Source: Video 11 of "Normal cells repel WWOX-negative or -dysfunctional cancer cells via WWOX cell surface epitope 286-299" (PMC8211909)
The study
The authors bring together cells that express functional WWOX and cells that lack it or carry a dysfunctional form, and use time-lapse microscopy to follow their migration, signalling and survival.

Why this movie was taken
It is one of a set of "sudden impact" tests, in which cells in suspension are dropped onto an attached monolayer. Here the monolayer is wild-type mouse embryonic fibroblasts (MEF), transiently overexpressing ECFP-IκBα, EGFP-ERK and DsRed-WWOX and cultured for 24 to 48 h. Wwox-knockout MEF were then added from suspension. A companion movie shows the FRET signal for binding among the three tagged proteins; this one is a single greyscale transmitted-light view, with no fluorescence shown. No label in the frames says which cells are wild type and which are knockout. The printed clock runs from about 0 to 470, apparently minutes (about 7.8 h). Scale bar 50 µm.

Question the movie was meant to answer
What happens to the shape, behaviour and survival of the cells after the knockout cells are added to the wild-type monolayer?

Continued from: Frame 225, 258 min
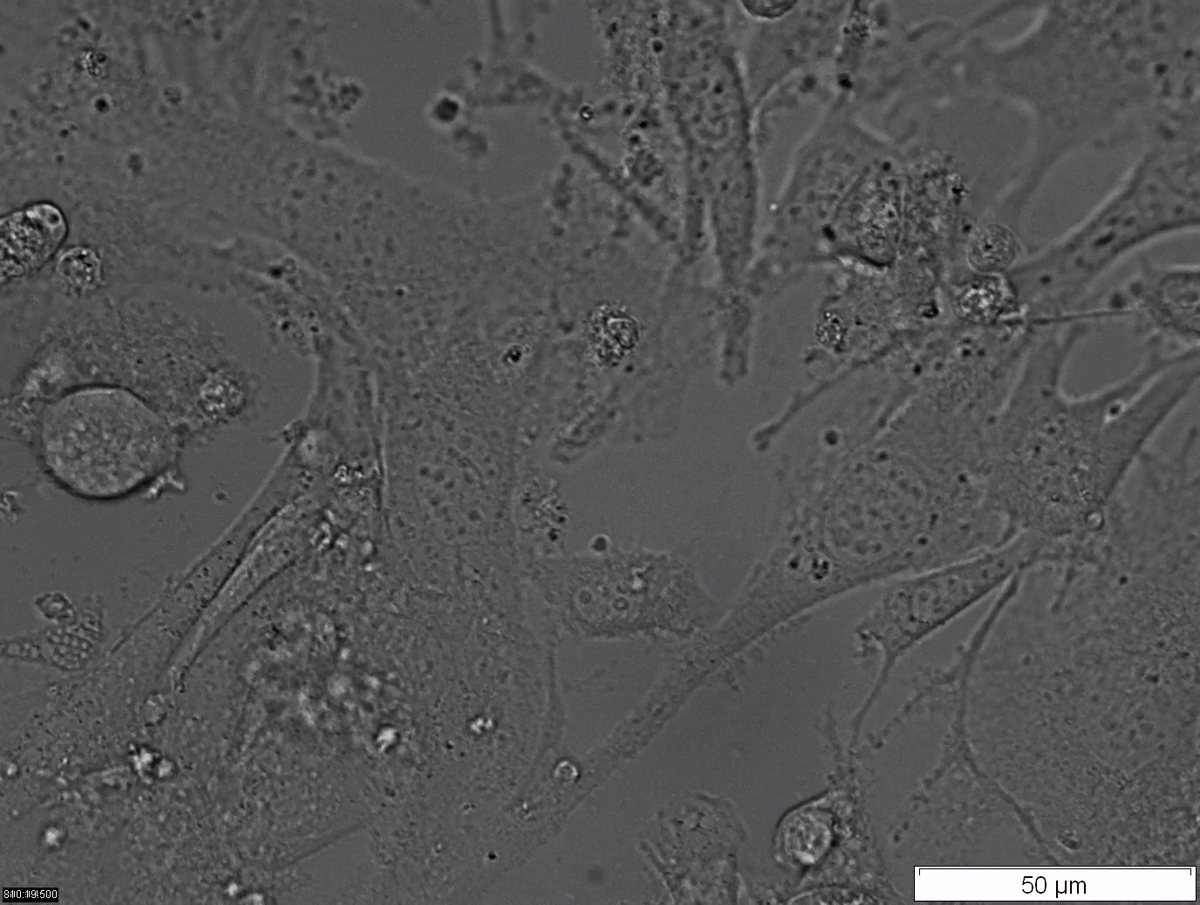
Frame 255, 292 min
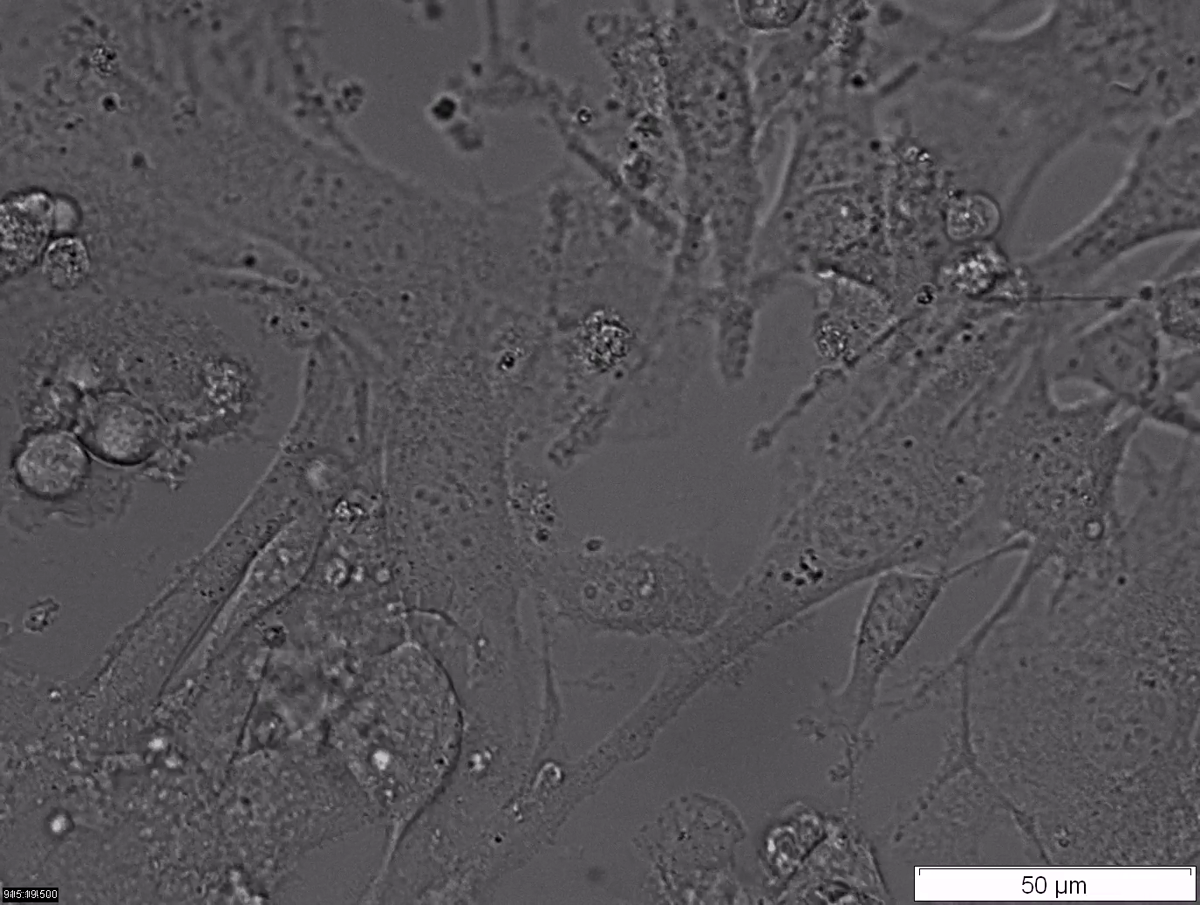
The broad cell that rounded up on the left sheet was entering mitosis rather than dying. It holds as a sphere until 840 min on the printed clock, about an hour after rounding, elongates by 855 min and has become two bodies by 870 min, one very refractile until about 885 min. By 900–915 min they are similar smooth cells about 13 µm across, touching each other, with a thin skirt at the outer one's margin. The sequence suits anaphase and cleavage by an actin-myosin ring, though chromosomes cannot be seen and 15-min sampling misses the furrow; the skirt is probably early re-spreading or residual adhesion.

A third broad cell, in the granular region of the lower-left sheet, now contracts abruptly. Little shows until a faint edge near 900 min, then by 915 min a curved margin encloses a body about 25 by 35 µm with a tapering tail. Adhesion release under tension is likely, but mitotic entry, damage and migration remain possible.

At the upper right, the bodies left by the earlier rounded fibroblast have flattened into adjoining cells that meet along a straight border, so it re-formed attached cells and did not die. One of the small rounded cells beside them swells a clear blister, probably local damage. The spindle cell in the gap shortens into a wedge still tethered at both ends, while most fibroblasts stay spread.

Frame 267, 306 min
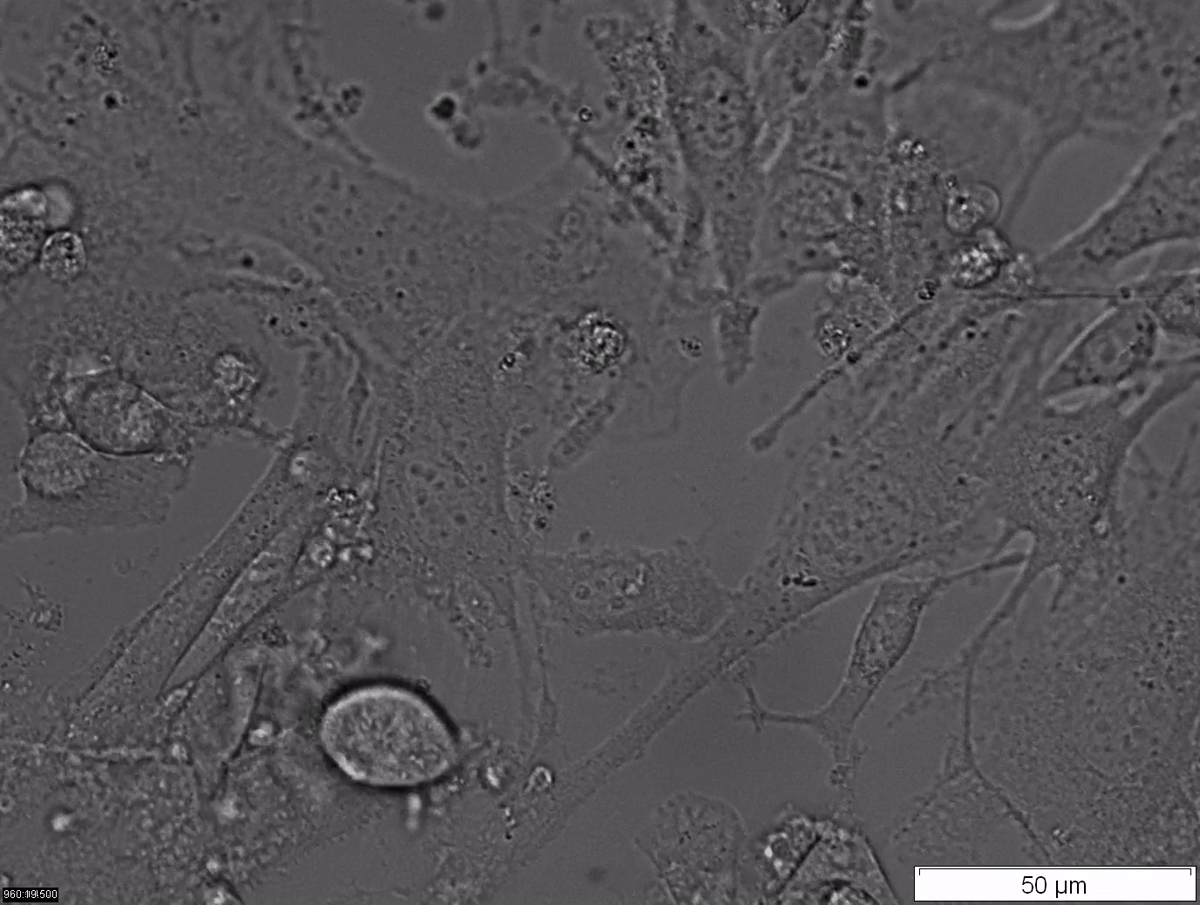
The third broad cell in the lower-left sheet completes its contraction, releasing most of its adhesions and gathering into a smooth, refractile oval of about 24 by 18 µm between 915 and 930 min on the printed clock, a single imaging interval. It leaves bare substrate beside it and keeps a short tether at its lower edge. It then holds that shape to 960 min without blebs or fragments, so mitotic rounding, driven by cortical actin-myosin and rising internal pressure, is now more likely than damage or migration. No cleavage is visible yet, and an early death remains possible.

The two daughters of the previous division re-attach: the thin skirt of the outer one widens into a broad lamella, while the inner one loses its round outline and a thin process on its side reaches the adjacent fibroblast. This supports the mitosis reading and shows that these cells survive division so far.

In the gap, the tethered wedge cell grows a long, branched side protrusion near its lower end, mostly after 945 min, probably by actin-driven probing of the substrate.

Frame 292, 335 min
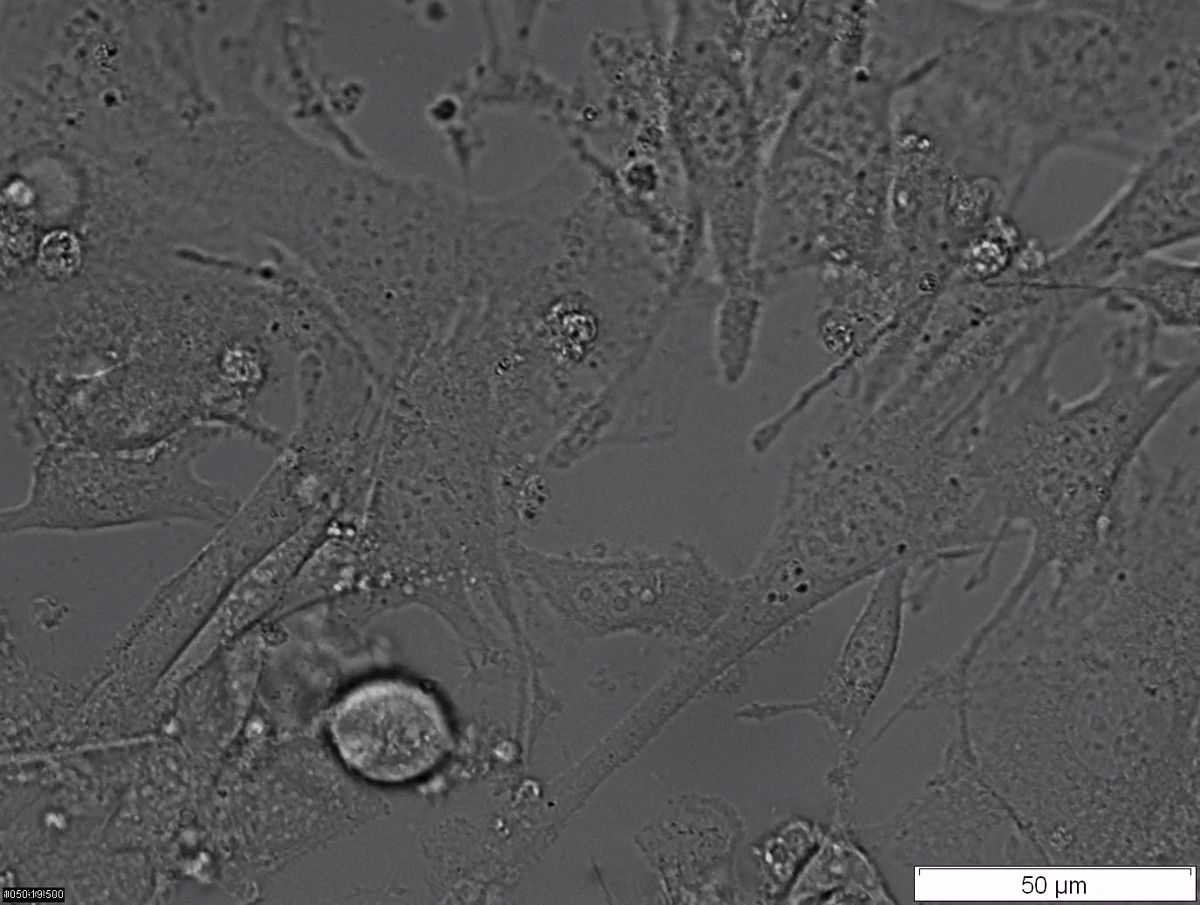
The rounded cell in the lower-left sheet is now held in a long arrest: at 1050 min on the printed clock, about 2 h after rounding, it still shows no cleavage, whereas the two left-sheet divisions rounded for roughly an hour. It keeps a smooth, refractile outline without blebs and shortens slightly, from about 24 to 22 µm, with pointed ends that suggest remaining tethers. A delayed mitosis, perhaps with the spindle checkpoint unsatisfied, is still likely, but death is now harder to exclude.

The previous division's daughters finish re-spreading. The outer one is broad with a straight to concave edge by about 990 min, and the inner one blends into the sheet by 1050 min, so both survive.

At the far right, a cell lying over a fibroblast narrows to a lens with a visible nuclear outline, then draws away toward the frame edge between 975 and 990 min, leaving an opening, probably as its rear adhesions release under tension. The wedge cell in the gap keeps its long side process, while its upper contact with the fibroblast narrows to a taper. At the far left, a blister on granular debris becomes broader and paler, consistent with swelling of damaged membrane.

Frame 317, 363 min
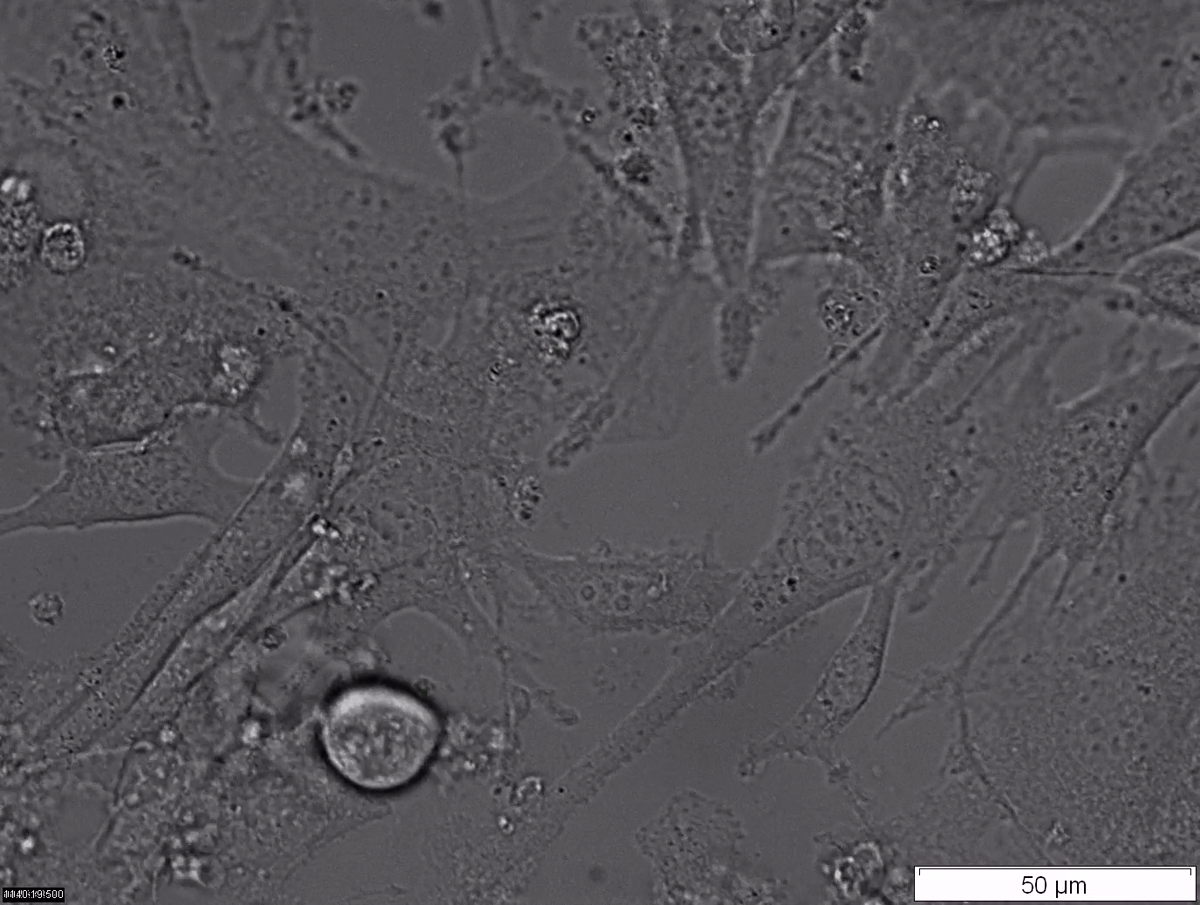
The rounded cell in the lower-left sheet has still not divided at 1140 min on the printed clock, about 3.5 h after rounding and roughly three times as long as the round phases of the two left-sheet divisions. It loses its pointed ends and becomes nearly spherical, about 21 by 19 µm, so its remaining tethers have probably shortened or released. Its smooth, refractile outline without blebs suggests the membrane is intact and cortical tension is holding. A checkpoint-held mitosis remains plausible, but without visible chromosomes so does a cell that has detached and is slowly failing.

In the gap, the wedge cell pulls in its long side process by 1065 min, then from about 1095 min grows a broader, lobed foot, and its body shifts toward it. Actin-driven protrusion with new adhesions is probably pulling it forward.

In the upper sheet, a fibroblast margin draws back by 1140 min into a bright concave edge beside a narrowing neighbour, suggesting local contraction. The far-left blister has faded, probably by collapsing. Most spread fibroblasts remain attached.

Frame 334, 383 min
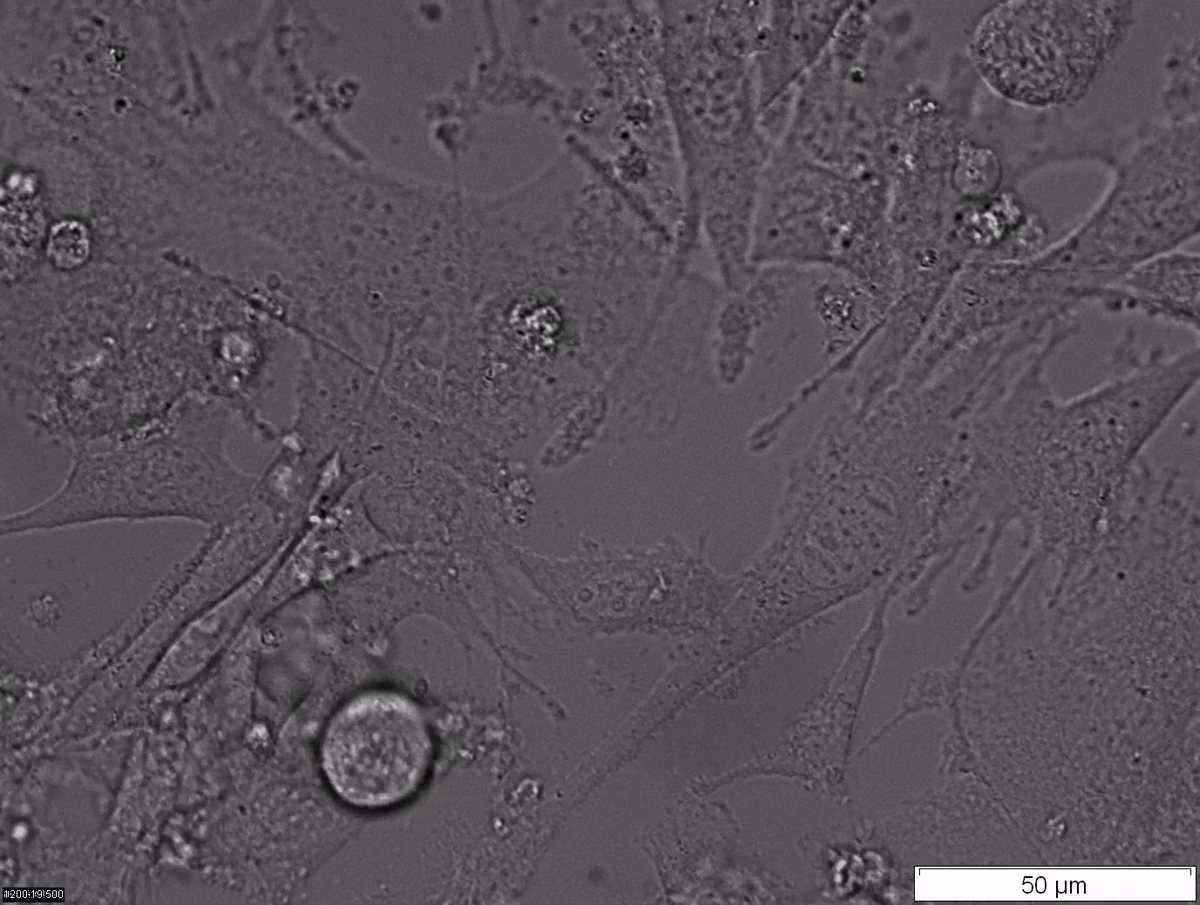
Another broad cell, at the upper-right edge of the sheet, abruptly loses adhesion. Between 1140 and 1155 min on the printed clock, one imaging interval, its flat, granular layer gives way to a smooth-edged body that then shifts inward, reaching about 28 µm across by 1200 min, with smooth, largely bare substrate around it. Release of adhesions under actin-myosin tension would explain the change. Mitotic entry and detachment before death both remain possible; a loose cell drifting in is less likely, because the flat layer disappears as the body forms.

The rounded cell in the lower-left sheet stays undivided about 4.5 h after rounding. It is now an almost perfect 20 µm sphere with a more evenly granular interior. Its intact outline argues against rupture, but arrest and slow failure remain unresolved.

In the gap, the wedge cell flattens into a triangle and narrows its lobed foot into a long, thin side process, so its contacts keep turning over. Beside the left spindle cells, a granular cell's margin draws into a concave edge, suggesting local tension.

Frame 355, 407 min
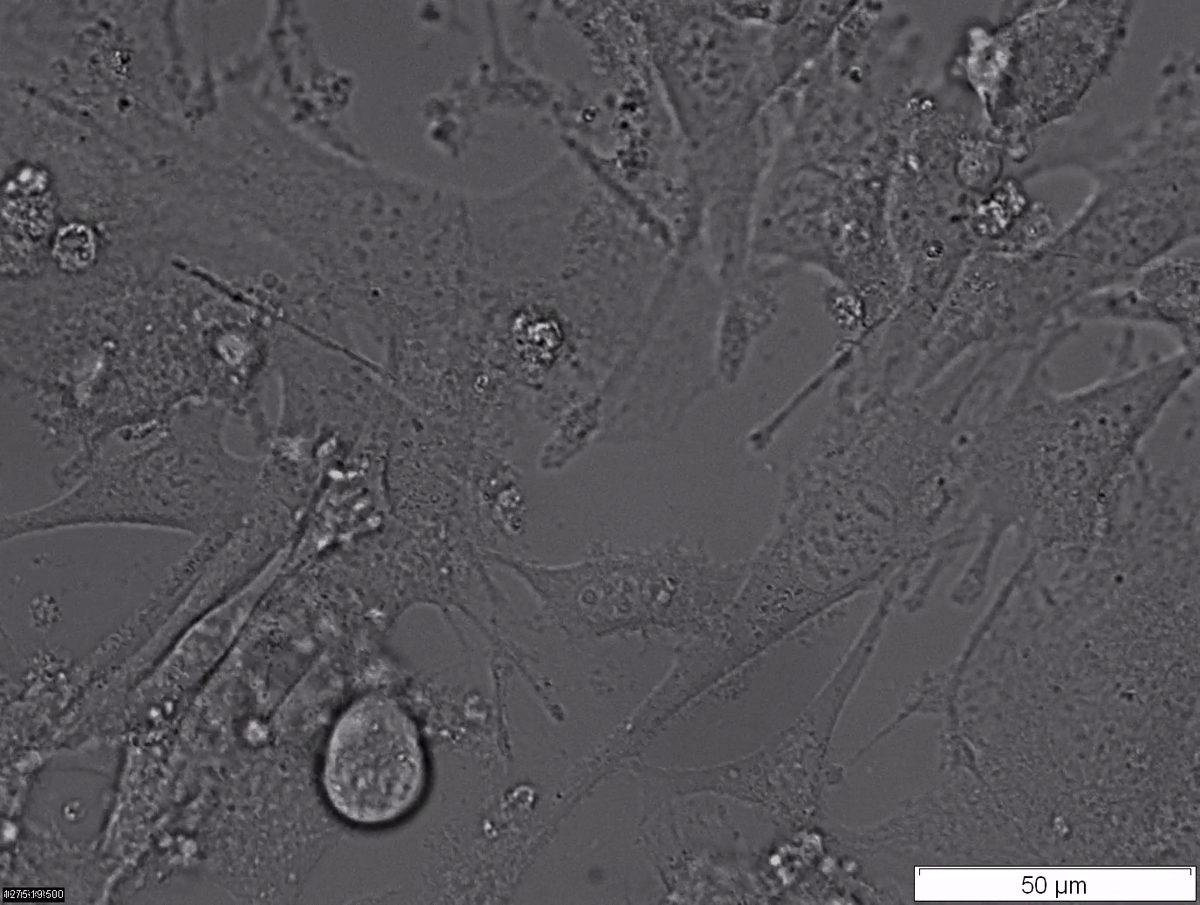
The long-rounded cell in the lower-left sheet finally changes shape without dividing. It stays spherical until about 1215 min on the printed clock, is egg-shaped by 1230–1245 min, and by 1275 min is a smooth oval of about 18 by 23 µm, nearly 6 h after rounding. Anaphase elongation is possible, but normally a furrow would follow within minutes and none appears across three images. Mitotic exit without cleavage, or uneven cortical tension in a failing cell, therefore also fits; the intact outline argues against rupture.

The rounded upper-right cell becomes angular between 1260 and 1275 min, about 1.75–2 h after rounding, with a refractile, lobed mass on its inner side. The first upper-right cell broke into bodies after a similar time and then re-spread, so blebbing division is a real alternative to early apoptosis, and its fate remains open.

Beside the left spindle cell, the vesicle-rich cell withdraws its side process by about 1245 min, then compacts, probably by actin-myosin contraction. In the gap, the wedge cell spreads a broad, thin foot, consistent with renewed actin-driven protrusion. Most fibroblasts stay attached.

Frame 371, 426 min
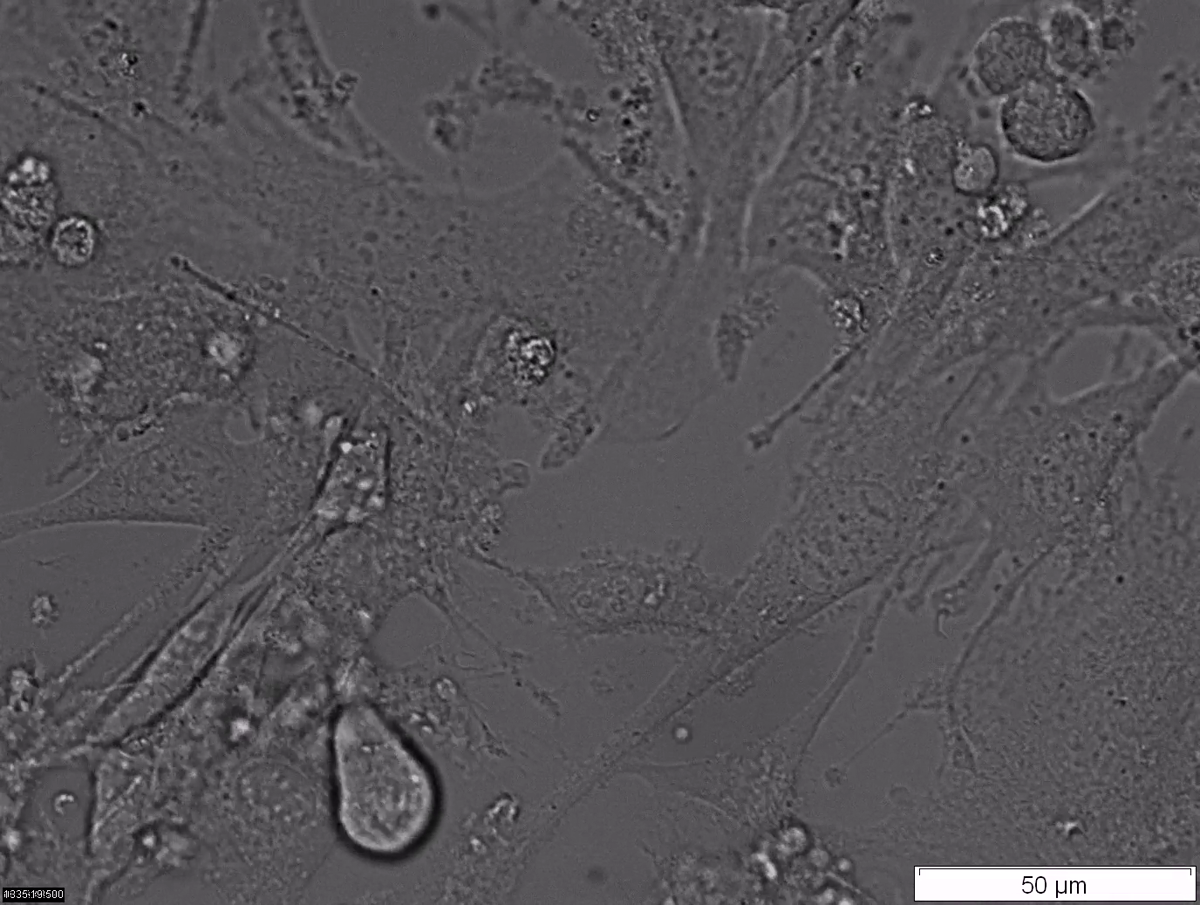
The upper-right rounded cell now breaks into several unequal bodies, repeating what the earlier upper-right fibroblast did before it re-spread. The angular body and its lobed mass reorganise between 1290 and 1305 min on the printed clock. By 1335 min, rounded, granular bodies of about 16, 13 and under 10 µm lie together over bared substrate. An irregular or multipolar division fits this sequence. Apoptosis, in which caspase-activated actin-myosin contraction drives blebbing and splitting, could also produce unequal bodies and is not excluded.

The long-rounded cell in the lower-left sheet elongates further, mostly after 1305 min, into a smooth pear about 28 by 18 µm, without a furrow nearly 7 h after rounding. Its narrow end points toward the granular cells above, where a small refractile knob links it to them. One-sided re-adhesion after mitotic exit without cleavage fits, as does uneven cortical contraction; a slow anaphase would be unusual.

The vesicle-rich cell beside the left spindle cell gains straight, concave edges, suggesting that it stays anchored at its corners under tension. The rest of the sheet remains attached.

